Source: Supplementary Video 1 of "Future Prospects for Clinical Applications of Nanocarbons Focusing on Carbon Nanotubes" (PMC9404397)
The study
A perspective article on how nanocarbons, mainly carbon nanotubes, could be tested for safety and used as biomaterials. One method it describes is an isolated lymphatic vessel perfusion system, built to watch how nanomaterials and lymphatic vessels interact.

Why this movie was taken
It illustrates that system. An afferent lymphatic vessel of the iliac lymph node was taken from a Wistar rat, cut to 2–3 mm, tied at both ends to glass micropipettes in an organ chamber, and filmed through a light microscope with a CCD camera. As described, the vessel is held at 6 cm H2O internal pressure in Krebs' solution (pH 7.4, 37.5–38.5 °C) aerated with 5% CO2 and 95% N2. The single greyscale view is a round field; there is no fluorescent marker, printed clock or scale bar. Frame interval and scale are not given. The video's description has more than one part; this file seems to be the vessel itself, but whether nanomaterial is present is unsure.

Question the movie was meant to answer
How does the isolated vessel behave over time in the chamber, and does its wall, width or interior change?

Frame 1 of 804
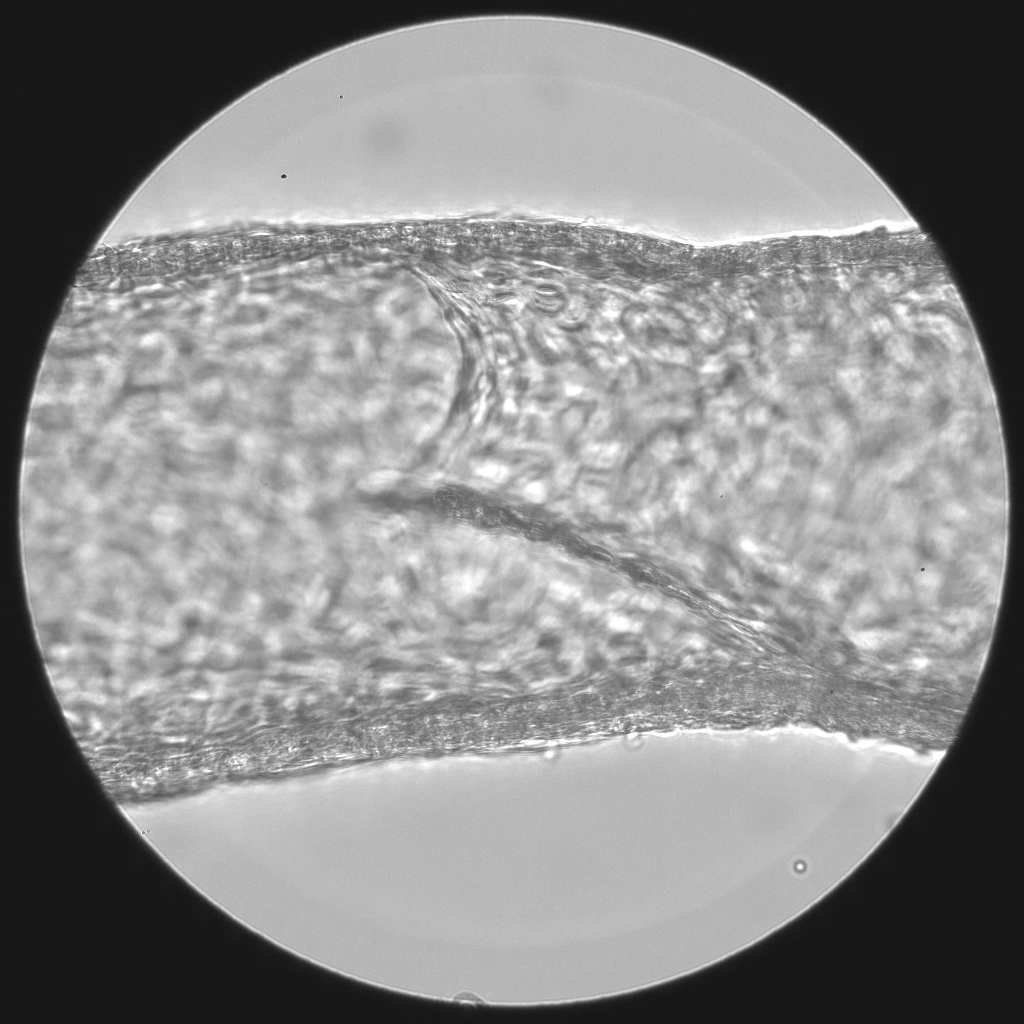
This is a collecting lymphatic vessel, a small pump that normally drives lymph toward the iliac node. Its wall holds an endothelial lining, lymphatic muscle cells and connective tissue. In such vessels, muscle action potentials admit calcium and trigger phasic contractions. Stretch from internal pressure sets their pace, and endothelial nitric oxide modulates it. Paired endothelial valve leaflets over a matrix core stop backflow, dividing the vessel into pumping units called lymphangions.

The segment includes a valve: one leaflet shows as a dense, oblique band from the lower wall to mid-lumen, and a curved fold from the opposite wall is probably the other leaflet's edge or attachment. The leaflets converge leftward, where the vessel widens like a valve sinus, so forward flow probably runs right to left. Whether the valve is open or shut is unclear from this view.

The pressurised vessel is distended, with smooth walls and a wide lumen, consistent with relaxation between beats, though one frame cannot separate this from a quiescent vessel. The mottling across the lumen is probably mostly the near and far walls out of focus, and no nanomaterial is identifiable. The experiment can now test whether the isolated wall holds its diameter or contracts spontaneously, and whether the valve moves with it.

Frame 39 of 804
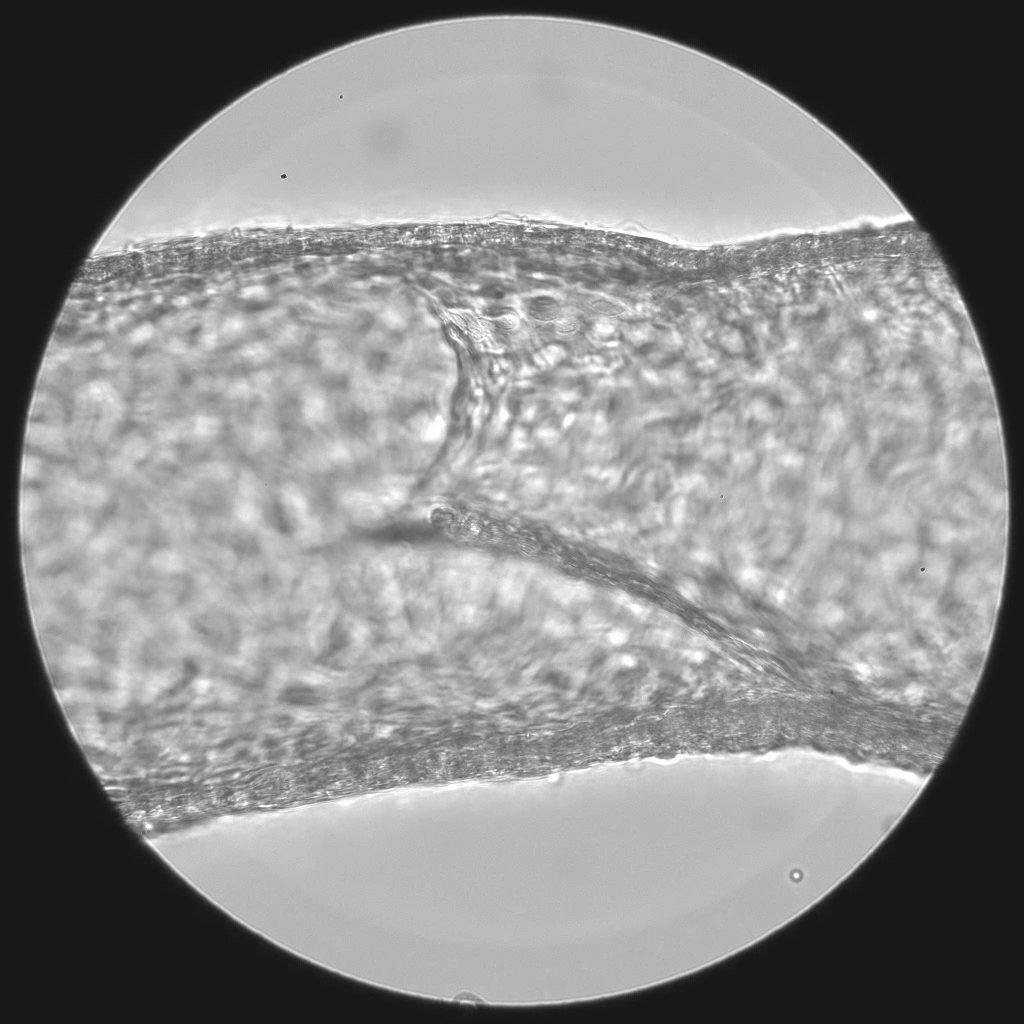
The lymphatic muscle is probably relaxing and the vessel refilling: its wall yields to the internal pressure and the vessel widens by roughly 5%. Nearly all the displacement is at the lower wall, while the upper wall barely moves, so the segment is probably shifting or bowing slightly as it dilates. Movement of the whole vessel alone would have carried both walls. The change is smooth and seems to slow toward the end, as expected when calcium falls, crossbridges detach and stretched collagen and elastin increasingly resist. Falling tone or a pressure change from the pipettes could look similar until a full beat is seen.

The attached leaflet travels with the lower wall, its free end moving about as far as the wall itself. The curved fold's visible end follows it at a short, nearly constant distance, about a twentieth of the vessel width, so the valve shows no opening or closing movement; the wall is probably carrying it. Whether that narrow cleft is a true opening or only a difference in depth cannot be told from one view.

The first frame therefore caught the vessel before full distension, not at a settled resting diameter.

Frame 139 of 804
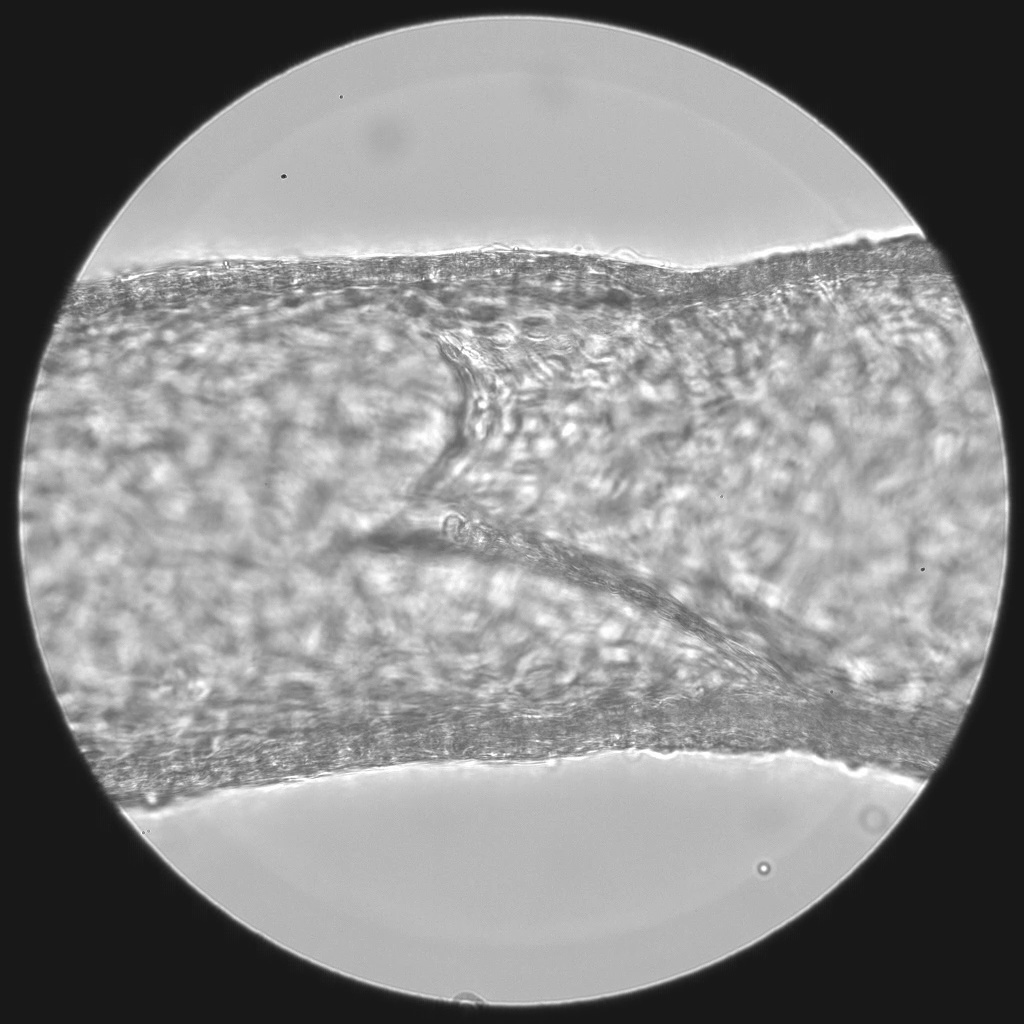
The lymphatic muscle now begins to contract after a pause near full distension, and the vessel narrows by about 8–9% around the valve. The wall holds its width for most of the interval, drifting slightly as a whole, then both sides move inward, slowly at first and faster by the end. A pause followed by accelerating shortening fits the start of a phasic beat: probably an action potential spreads through coupled muscle cells, calcium enters, and myosin crossbridges pull against the internal pressure. This strengthens the earlier reading of relaxation and refilling, though a pressure change from the pipettes is not excluded until the vessel re-widens.

The shortening is uneven: the sinus side of the valve narrows clearly, while the segment beyond the leaflet's base starts about 10–20 frames later and barely changes, so a contraction wave may be travelling from the sinus side, or the stiffer valve base resists. The curved fold shortens and bends more sharply as the walls close in, but its visible end keeps its short distance from the lower leaflet, so no opening movement shows.

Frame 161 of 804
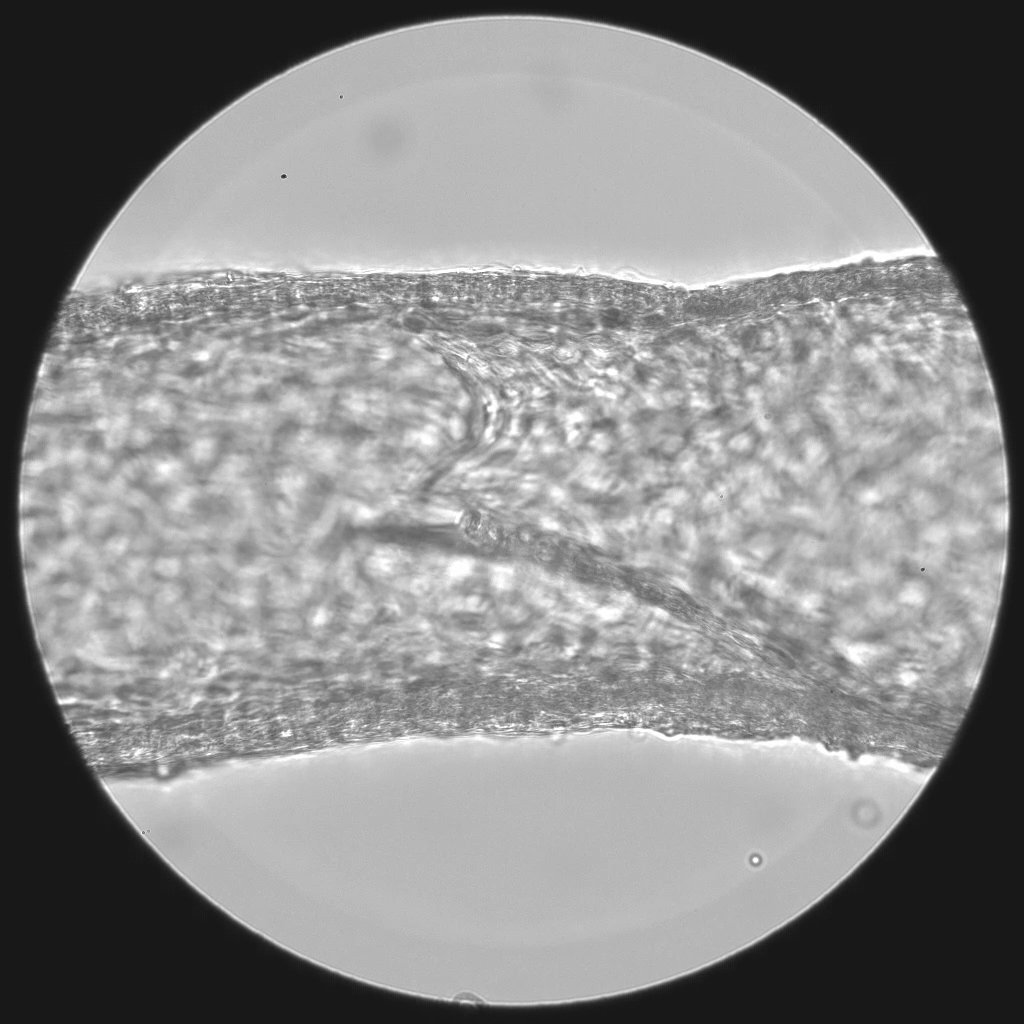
The lymphatic muscle carries its contraction deeper, narrowing the vessel around the valve by roughly another 9% with no sign yet of relaxation. Both walls move inward fairly steadily, so this is active-looking shortening rather than sideways drift. Calcium probably remains high enough for crossbridge cycling to keep working against the internal pressure.

The segment beyond the leaflet's base, which lagged earlier, now narrows too, though somewhat less than the valve region. Its late recruitment fits excitation spreading between coupled muscle cells, or a slower contraction there; it weakens the idea that a stiff valve base alone held it back. The pipettes' pressure could still contribute until re-widening is seen.

The approaching walls carry the leaflets closer to the axis, and the curved fold bows further toward the presumed upstream side. That could reflect higher pressure on the sinus side of a closed valve, or simply buckling as its attachments converge. The leaflets show no clear gap, so ejection through this valve cannot be inferred.

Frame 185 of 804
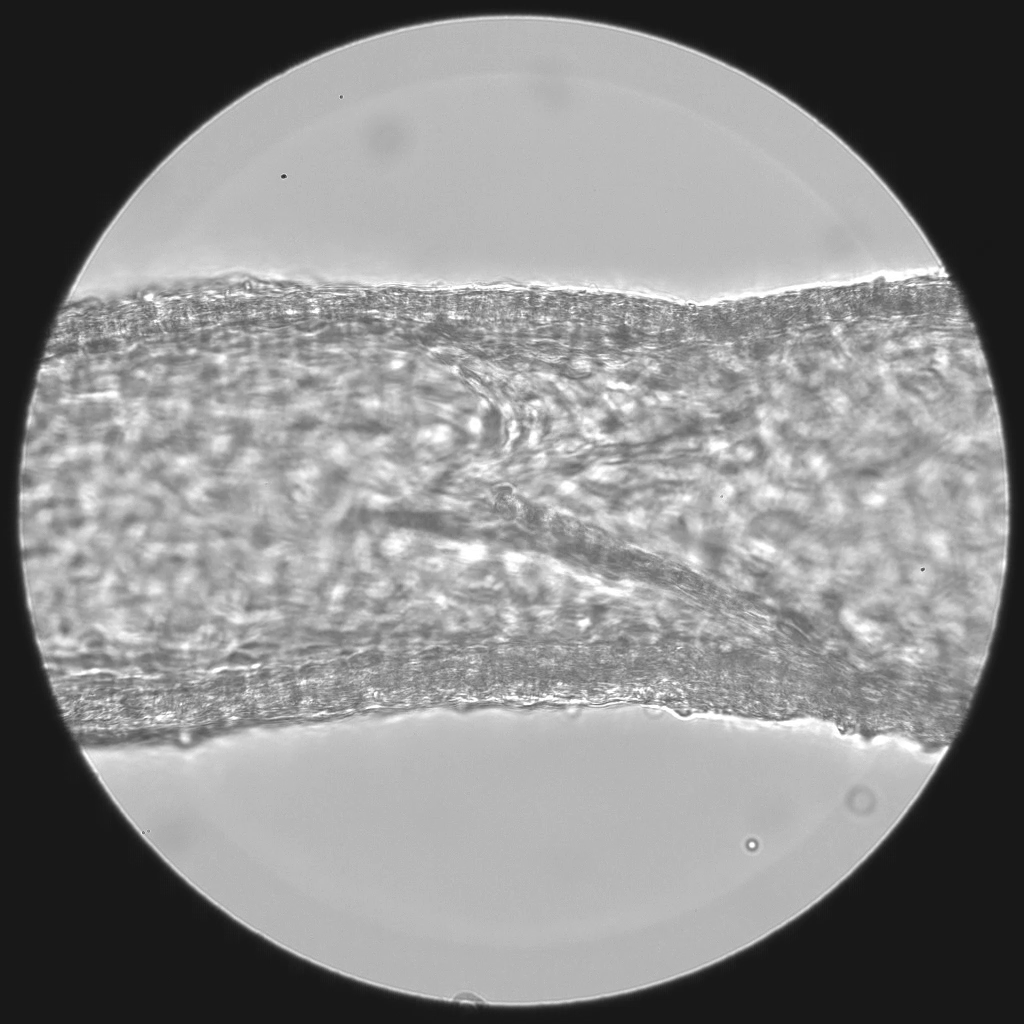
The lymphatic muscle keeps shortening, narrowing the vessel around the valve by roughly another 9%, or about a quarter below its full distension. Both walls move inward without re-widening, so the beat has probably not peaked, with crossbridges still cycling against the internal pressure, although the shortening begins to slow on the sinus side. Beyond the leaflet's base, the segment that lagged at first now narrows almost as much as the valve region, so contraction has become nearly uniform. This supports delayed recruitment, though a pressure change from the pipettes remains possible.

Both leaflets move toward the presumed upstream side, farther than nearby wall irregularities do, with the lower leaflet's round end shifting most noticeably late in the interval and starting to lift away from its blurred tip. A closed valve pushed back by higher pressure on its sinus side could do this, as could slackening as the attachments converge. New straight folds run from the upper leaflet region toward the place where the leaflets converge, probably slack leaflet tissue gathering. The short space between the fold's end and the lower leaflet does not widen, so neither opening nor ejection can be inferred.

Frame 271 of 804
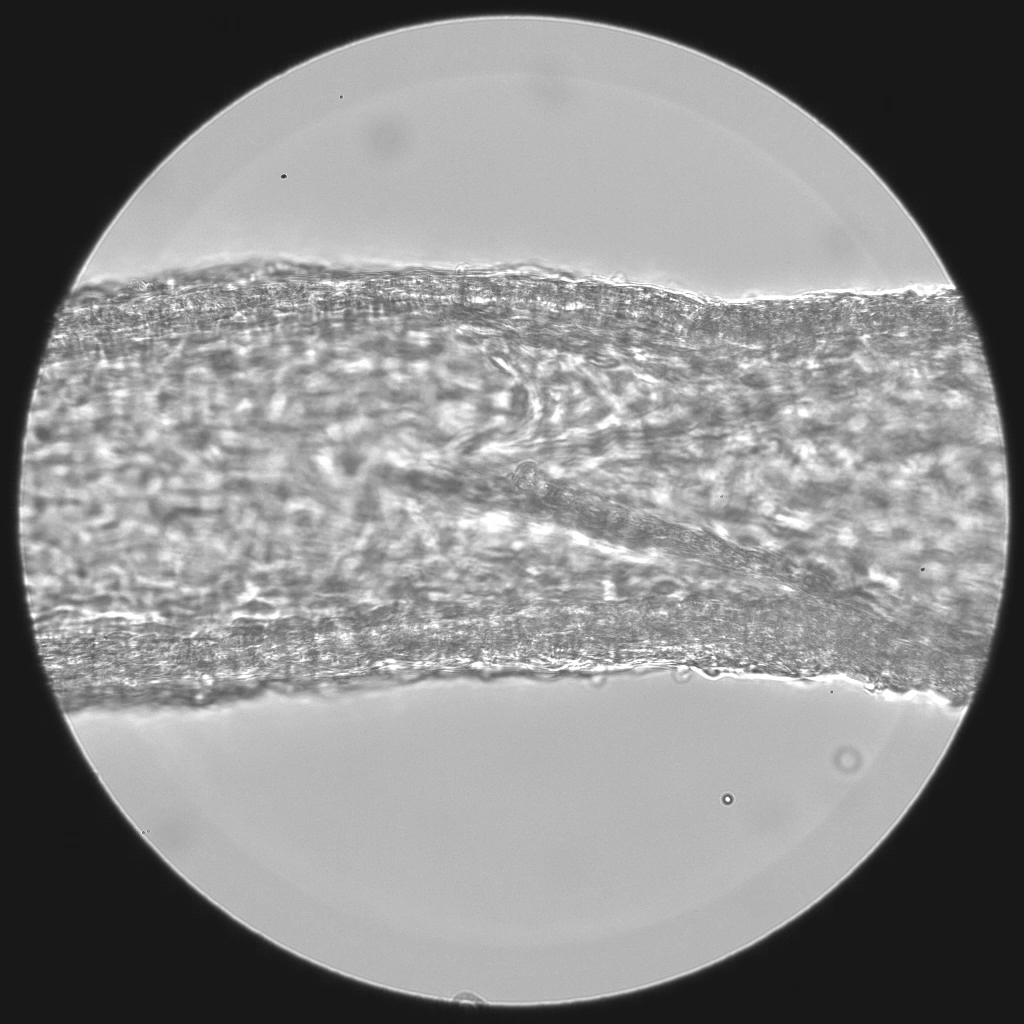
The lymphatic muscle passes the peak of its contraction and begins to relax. Around the valve the vessel first narrows by about another tenth, to roughly a third below full distension. The shortening slows to a brief plateau, then the wall re-widens by several percent, mainly late in the interval. Calcium is probably being returned to stores and extruded, letting myosin detach so that internal pressure can stretch the wall again.

Relaxation is uneven: the valve region re-widens while the segment beyond the leaflet's base, which joined the contraction late, stays close to its narrowest. That lag at both ends of the beat fits a wave that reaches the far segment later. With the re-widening, it favours a phasic contraction over a shared pressure change from the pipettes.

The lower leaflet separates into two strands near peak narrowing. The sharp strand that carries the round body rises until it touches or overlaps the upper fold, while a blurred strand at another depth stays behind; as the wall eases, the round body leaves the fold and the strands close up again. The two leaflets may be pressing together as their attachments converge, or only overlapping in projection, so opening or closing remains unresolved. Over the whole interval the round body shifts upstream about as far as nearby wall landmarks.

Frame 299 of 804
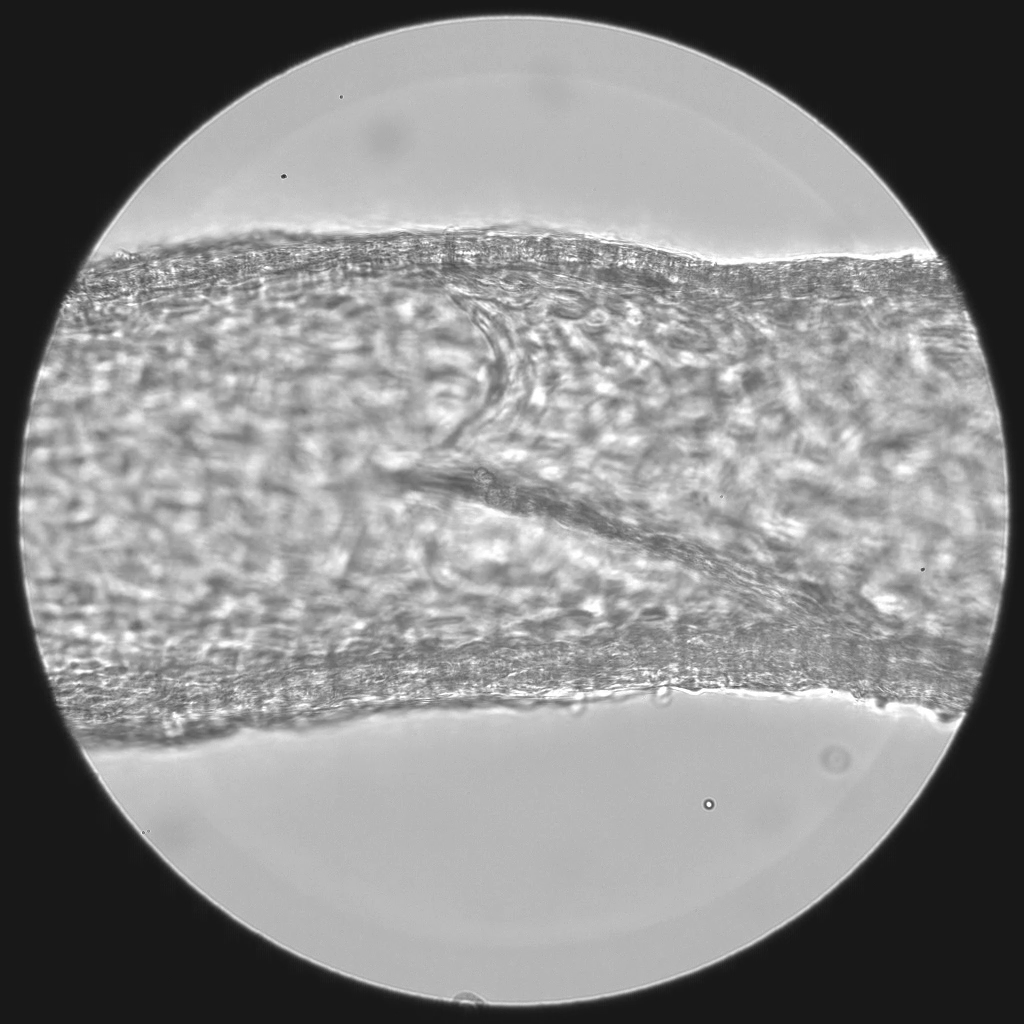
The lymphatic muscle is now relaxing along the whole visible vessel, which refills to roughly 17% wider around the valve and regains about half the diameter it lost. Both walls move outward at a fairly steady rate with no slowdown yet, so crossbridges are probably still detaching as calcium falls, and the vessel has not reached passive stretch. The wall also looks thinner, as expected when the same tissue spans a larger circumference, though focus may contribute.

The segment beyond the leaflet's base, which had stayed near its narrowest, now widens by about 13%. It was late to relax, not held in tone, which supports a contraction that reaches and leaves this segment later than the sinus side.

As their attachments separate, the crowded folds of the upper leaflet resolve into one smoother, longer curve, probably slack being taken up. A small round body on the lower leaflet shifts downstream farther than nearby wall landmarks, suggesting that the leaflet partly reverses its earlier upstream displacement. The fold still bows upstream and keeps its short distance from the lower leaflet, so valve opening is not shown.

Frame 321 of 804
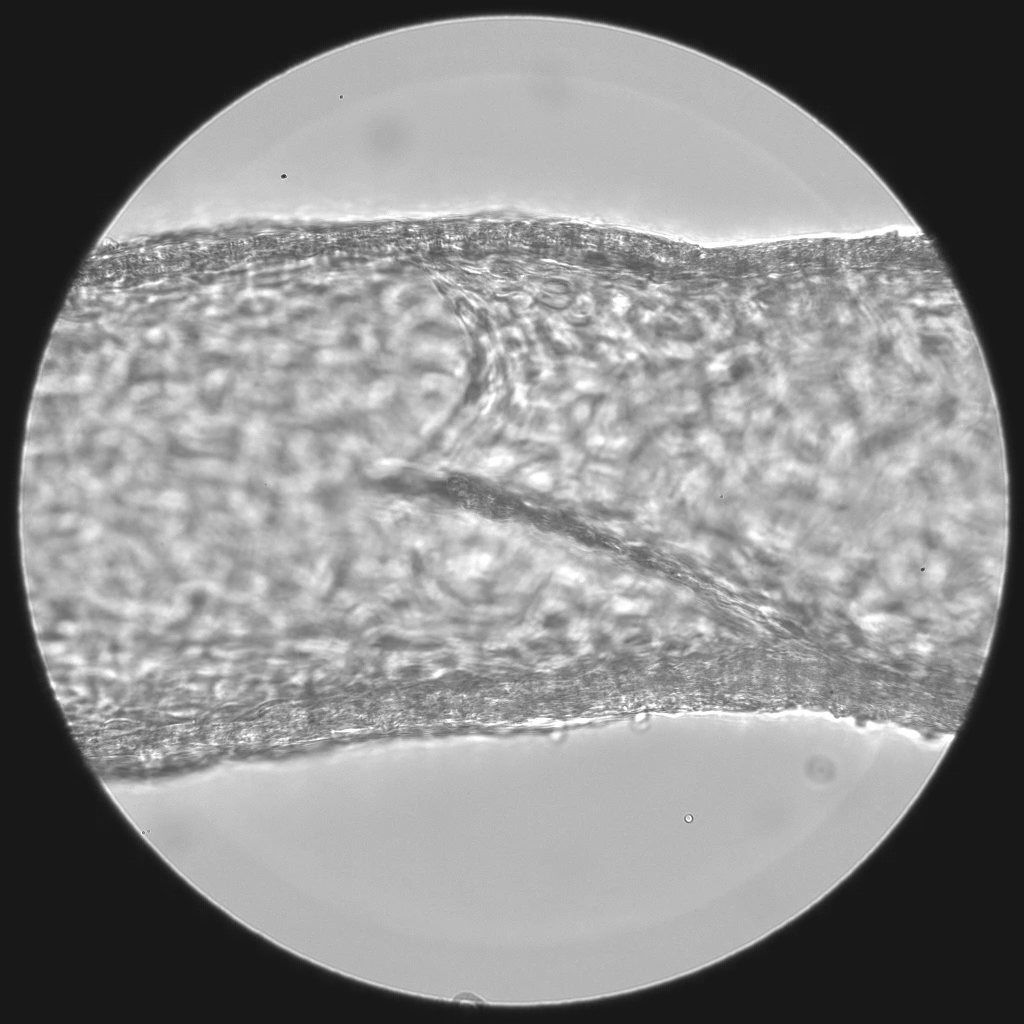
The lymphatic muscle keeps relaxing and the vessel keeps refilling, widening by about 9% around the valve to roughly a tenth short of its full distension. Both walls still move outward, but more slowly per frame than over the previous interval. That slowing fits late relaxation: most crossbridges have probably detached as calcium falls, and stretched collagen and elastin now carry more of the internal pressure. The segment beyond the leaflet's base widens by nearly as much, about 8%, so its late start has become a nearly parallel recovery.

The valve drifts downstream, but beads on the lower wall move about as far, so the wall is probably carrying the leaflets as the vessel recoils lengthwise from the contraction. The upper leaflet's curve lengthens as its attachments separate, consistent with further uptake of slack. It still bows upstream and ends close to the lower leaflet without a clear gap, so refilling through this valve is not demonstrated.

